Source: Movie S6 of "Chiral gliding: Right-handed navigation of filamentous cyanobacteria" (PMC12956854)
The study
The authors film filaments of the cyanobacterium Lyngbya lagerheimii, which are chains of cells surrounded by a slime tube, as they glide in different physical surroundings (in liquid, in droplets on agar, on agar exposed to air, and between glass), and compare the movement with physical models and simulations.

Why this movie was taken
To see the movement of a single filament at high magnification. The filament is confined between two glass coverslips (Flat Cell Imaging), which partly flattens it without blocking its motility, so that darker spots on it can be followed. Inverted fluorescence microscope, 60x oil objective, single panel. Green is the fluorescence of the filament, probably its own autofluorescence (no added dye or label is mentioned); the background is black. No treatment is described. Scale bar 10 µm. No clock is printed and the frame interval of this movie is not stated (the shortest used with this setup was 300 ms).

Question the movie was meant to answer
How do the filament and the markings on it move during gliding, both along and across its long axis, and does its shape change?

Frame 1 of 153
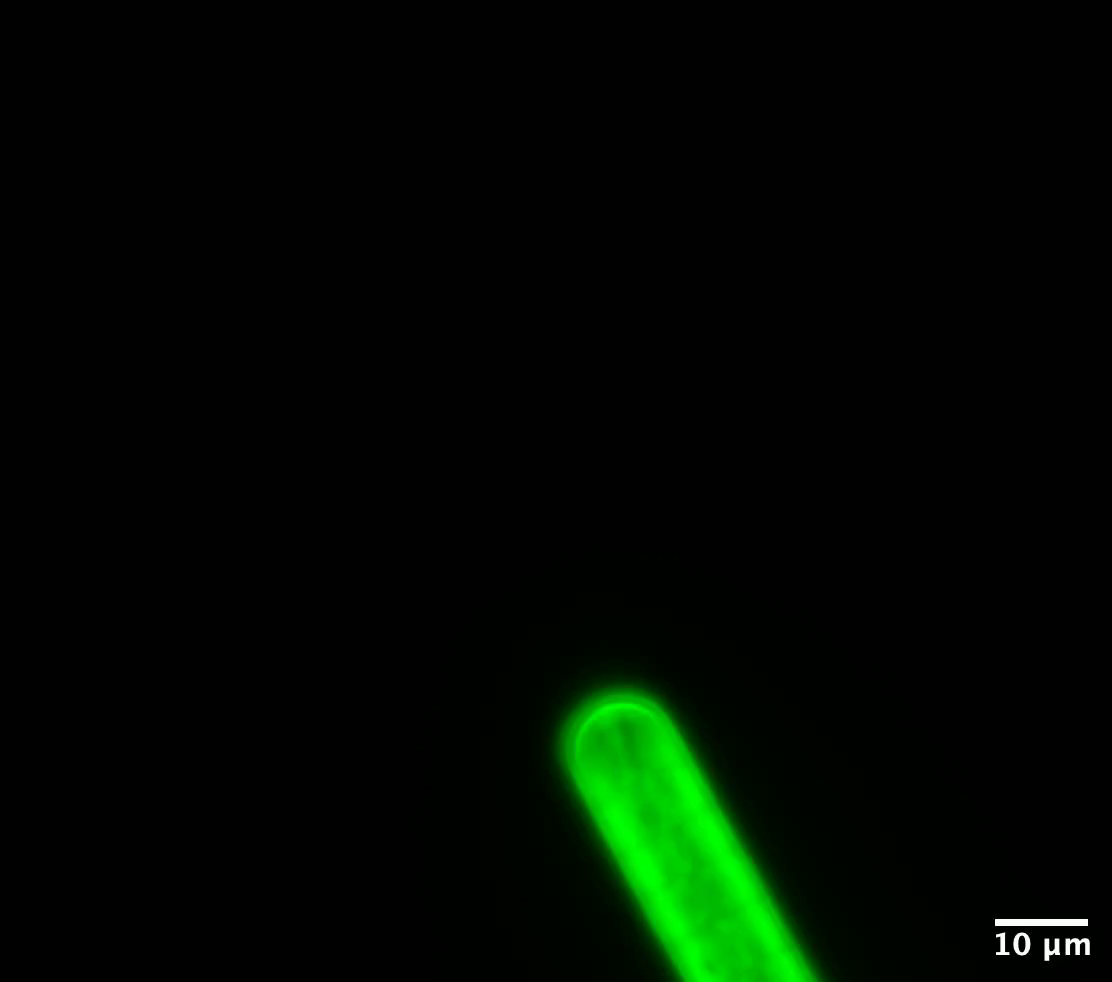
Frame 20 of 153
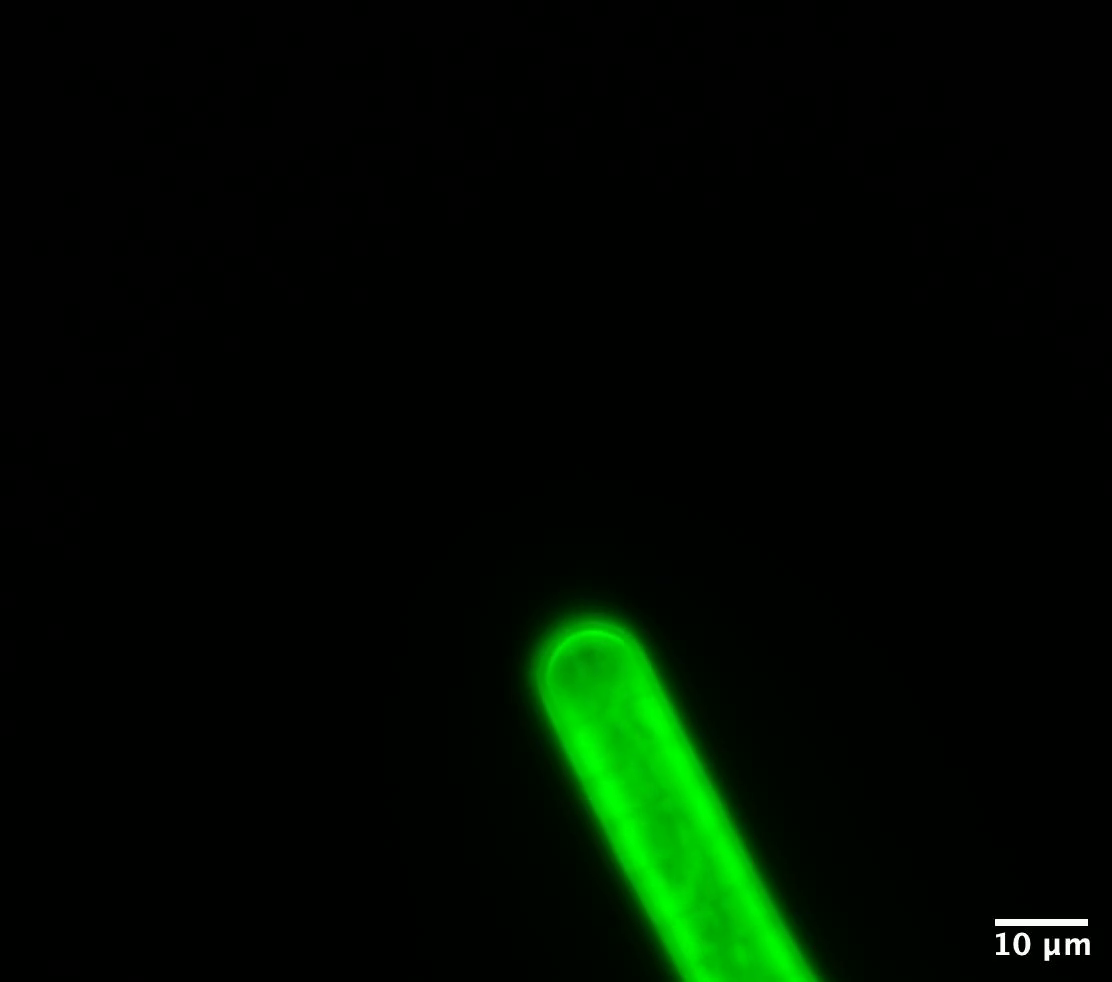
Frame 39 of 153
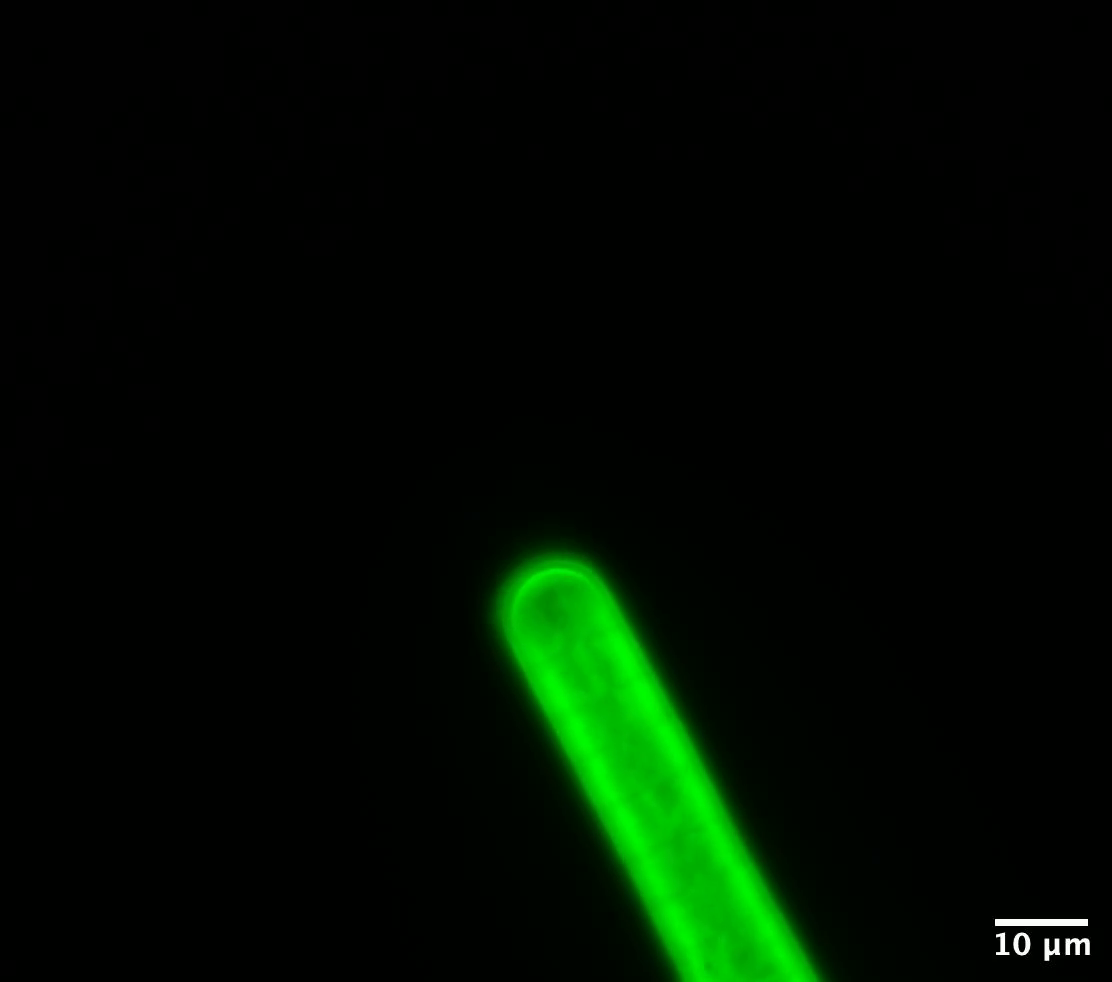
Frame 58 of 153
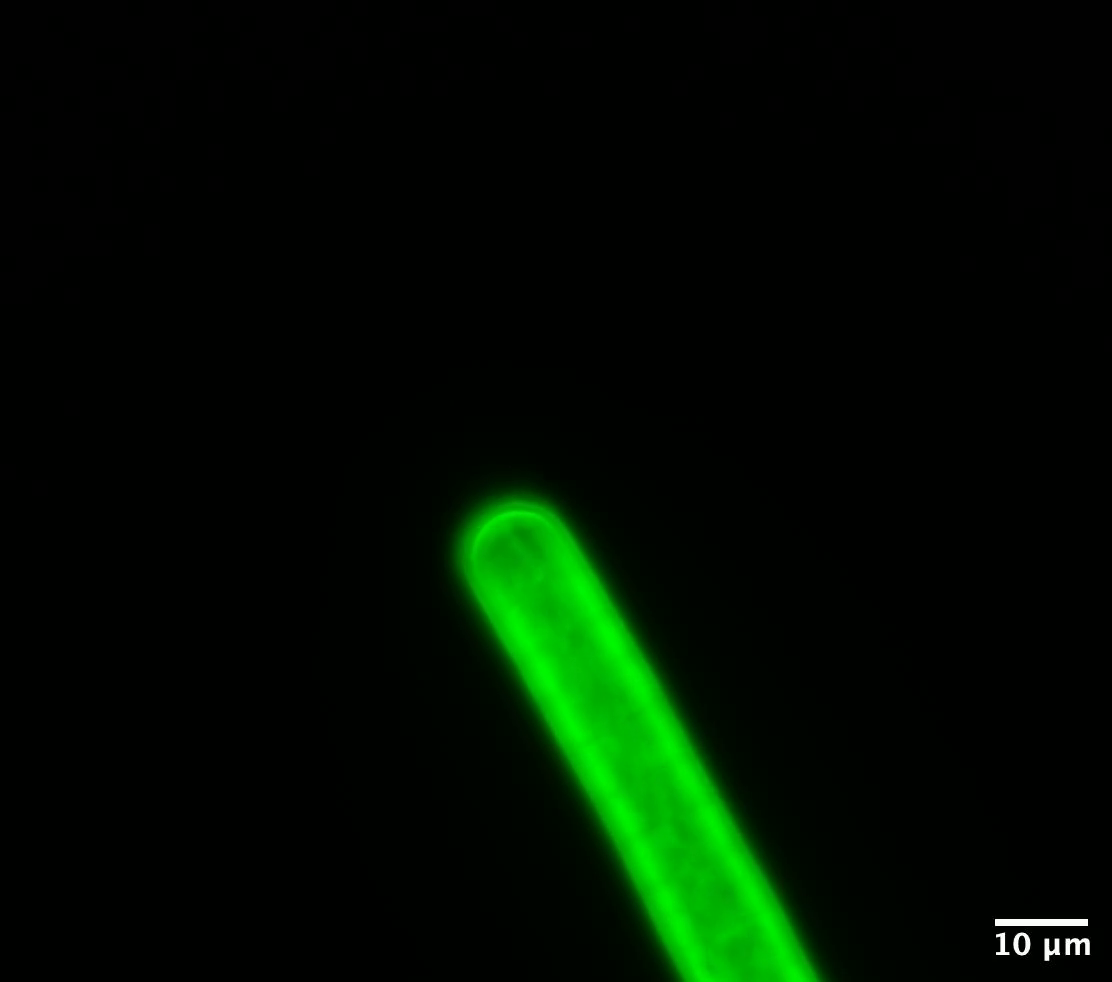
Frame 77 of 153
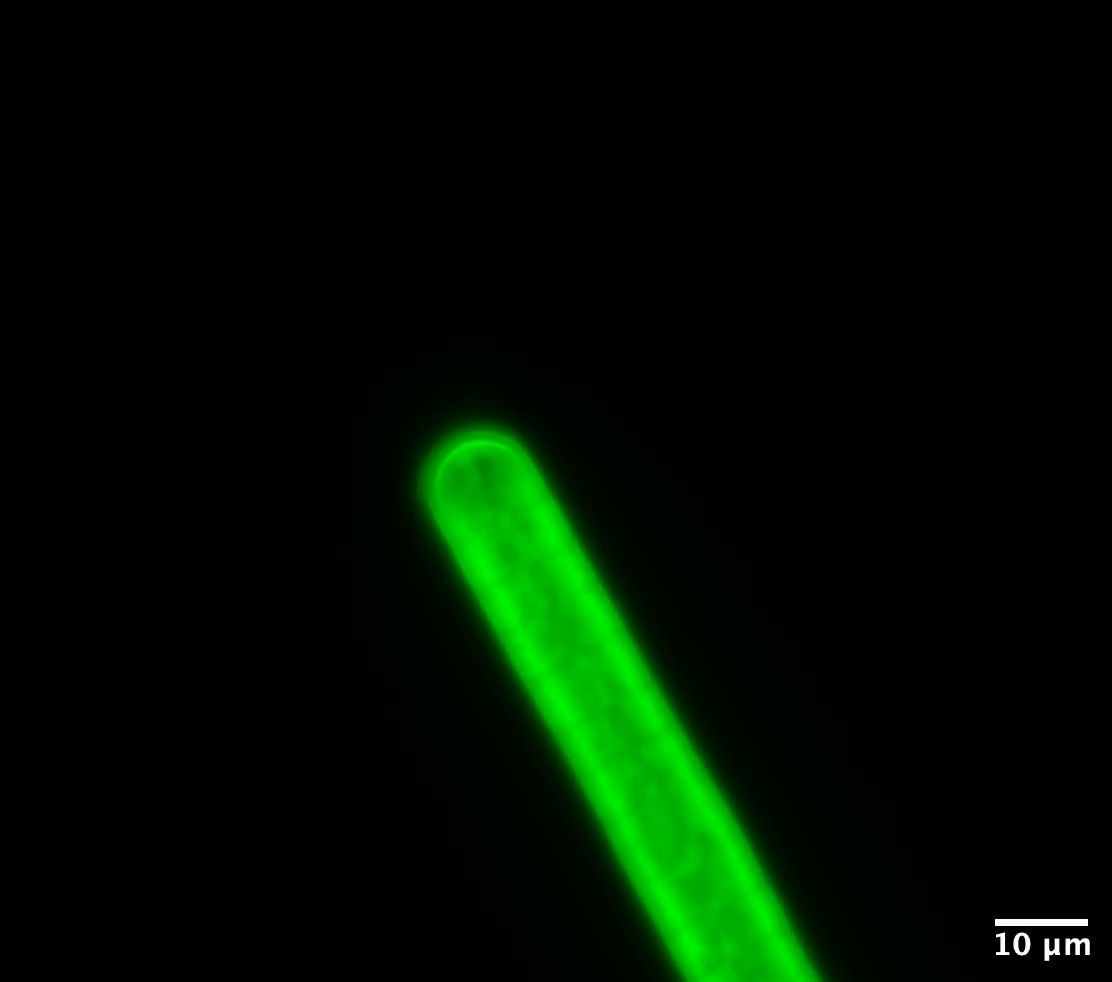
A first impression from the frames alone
The trichome rolls about two full turns without travelling sideways. The markings come round about twice, yet the trailing segments stay within about 0.6 µm of one track. By geometry, a 12 µm wide cylinder rolling without slip on one surface would travel about 75 µm sideways in two turns. The envelope must therefore slip almost completely around its circumference, or the tractions from the two glass faces must cancel, or the trichome must turn inside slime that stays still. Which of these holds decides whether the roll takes part in propulsion or is a nearly free by-product of helically directed thrust. The missing sideways travel is seen; the explanations are inference.

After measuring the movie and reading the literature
Gliding filament spins twice without rolling sideways
One cyanobacterial filament filmed gliding between two glasses turned two full times about its long axis while its body stayed within about 0.7 µm of one line, so it spun in its track instead of rolling across the glass, much as its authors and an earlier Phormidium study already describe.

The first reader noticed that a filament gliding between two glasses turns about twice without moving sideways. In the one filament filmed this way (1 of 1), the pixels bear this out. In a frame moving with the tip, the texture returns after 77 frames with a correlation near 0.9, and frame 1 matches frame 148 after a second turn. About 6–7 frames are missing at 133→134, which makes 2.04 turns. The slightly bent tip swings with the same period, so this is true rotation and not a repeated marking.

Meanwhile the filament advances 67 µm. At fixed points 9–43 µm up the track its midline stays within 0.5–0.7 µm; near the swinging tip the range is 1.0–1.5 µm. A slow drift of 0.3 µm per 100 frames exists. Rolling on one surface would have given 77–85 µm, and at least 52 µm for the narrowest width I can defend.

Why it does not roll is not decided by this movie, because no slime is visible. The authors already give an answer: the filament rotates inside a slime tube that "largely suppresses lateral translation", turning sideways force into spin, and Fig. 1C shows such a tube. The nearest independent paper, on Phormidium, describes clockwise rotation, tip precession and guidance by a sheath; in Fluctiforma, complexes pass through a slime pattern that stays still. Opposing tractions from the two glass faces remain possible. Movie S1, on one surface, weakens that idea only slightly: the tip hook changes side 11 times while the path shifts by at most 2.6 px over a 251 px run, but turns cannot be counted and the filament slowly swings off its first line. Whether spin helps propulsion is untested.

One thing emerged that the paper does not say. Its rotation speed comes from how fast dark spots cross the filament, "assuming a flat filament". Here that crossing speed is 0.34–0.39 of the gliding speed, whereas one turn in 77.5 frames needs at least 0.77 for a flat ribbon and 1.22 for a round one of 12.5 µm width. A fixed focal plane inside a rigidly turning body would explain the gap. Against this, a flat body only 8.1 µm wide would give 0.50, close to the published 0.53; cell-wall modulation strongest near ±6 µm makes that unlikely. Cross-section and depth were not measured, and Fig. 4B may show another filament.

The original finding is real but already reported and explained; what is left is a slip value and a turn period for one filament.

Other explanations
1. Tractions from the two glass faces cancel (about 18% as main cause). By symmetry this works in Movie S6 and nothing there excludes it. Weakly against: Movie S1, whose hook flips might be rocking and not full turns.
2. The envelope slips on the glass with no stationary tube (about 7%). Not distinguishable in Movie S6; Fig. 1C shows a tube in this species.
3. Distant parts pin the filament (about 3% alone; likely contributes). Only the front 33–101 µm is in view.
4. Marks do not report true rotation (under 1%). Against: two texture returns and an independent sway of the same period.
5. Stage or image registration hides a drift (about 1%). Against: frame-fixed specks and a smooth track; the specks may be on the camera.

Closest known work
PMC12956854 (source, opened): same movie, same claim and explanation; lacks the turn count and slip number.
PMC4284469 (Phormidium sp. KS, opened), nearest independent paper: clockwise rotation with forward gliding, tip precession, sheath guiding the filament; its Fig. 9B legend proposes lateral sliding without a sheath. On agar, no measured slip.
PMC12286601 (Fluctiforma draycotensis, opened): translation coupled to rotation by TIRF, slime tube fixed relative to the moving filament.
PMC11178357 (O. lutea, K. animale, opened): helical force or friction components "merely add rigid-body rotation during free gliding".
PMC8794177 (Phormidium lacuna, opened): its "lateral movement" in liquid is a different phenomenon.
Left as new: the turn count and slip value for one filament, and the period-based check of surface speed.

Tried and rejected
Marks as a two-fold or chance repeat (rejected: high r over 26 µm of texture, both halves, and a sway of one period). Break at 133→134 as a repeat (rejected: forward jump of 6–7 missing frames, counted in). Saturation (under 0.03% of pixels). Slime trail in the stretched background (only halo and compression blocks). Counting turns in Movie S1 (undersampled, not claimed). Movie S3 for roll (too coarse). Narrow flat body as the cure for the speed mismatch (not excluded, disfavoured).

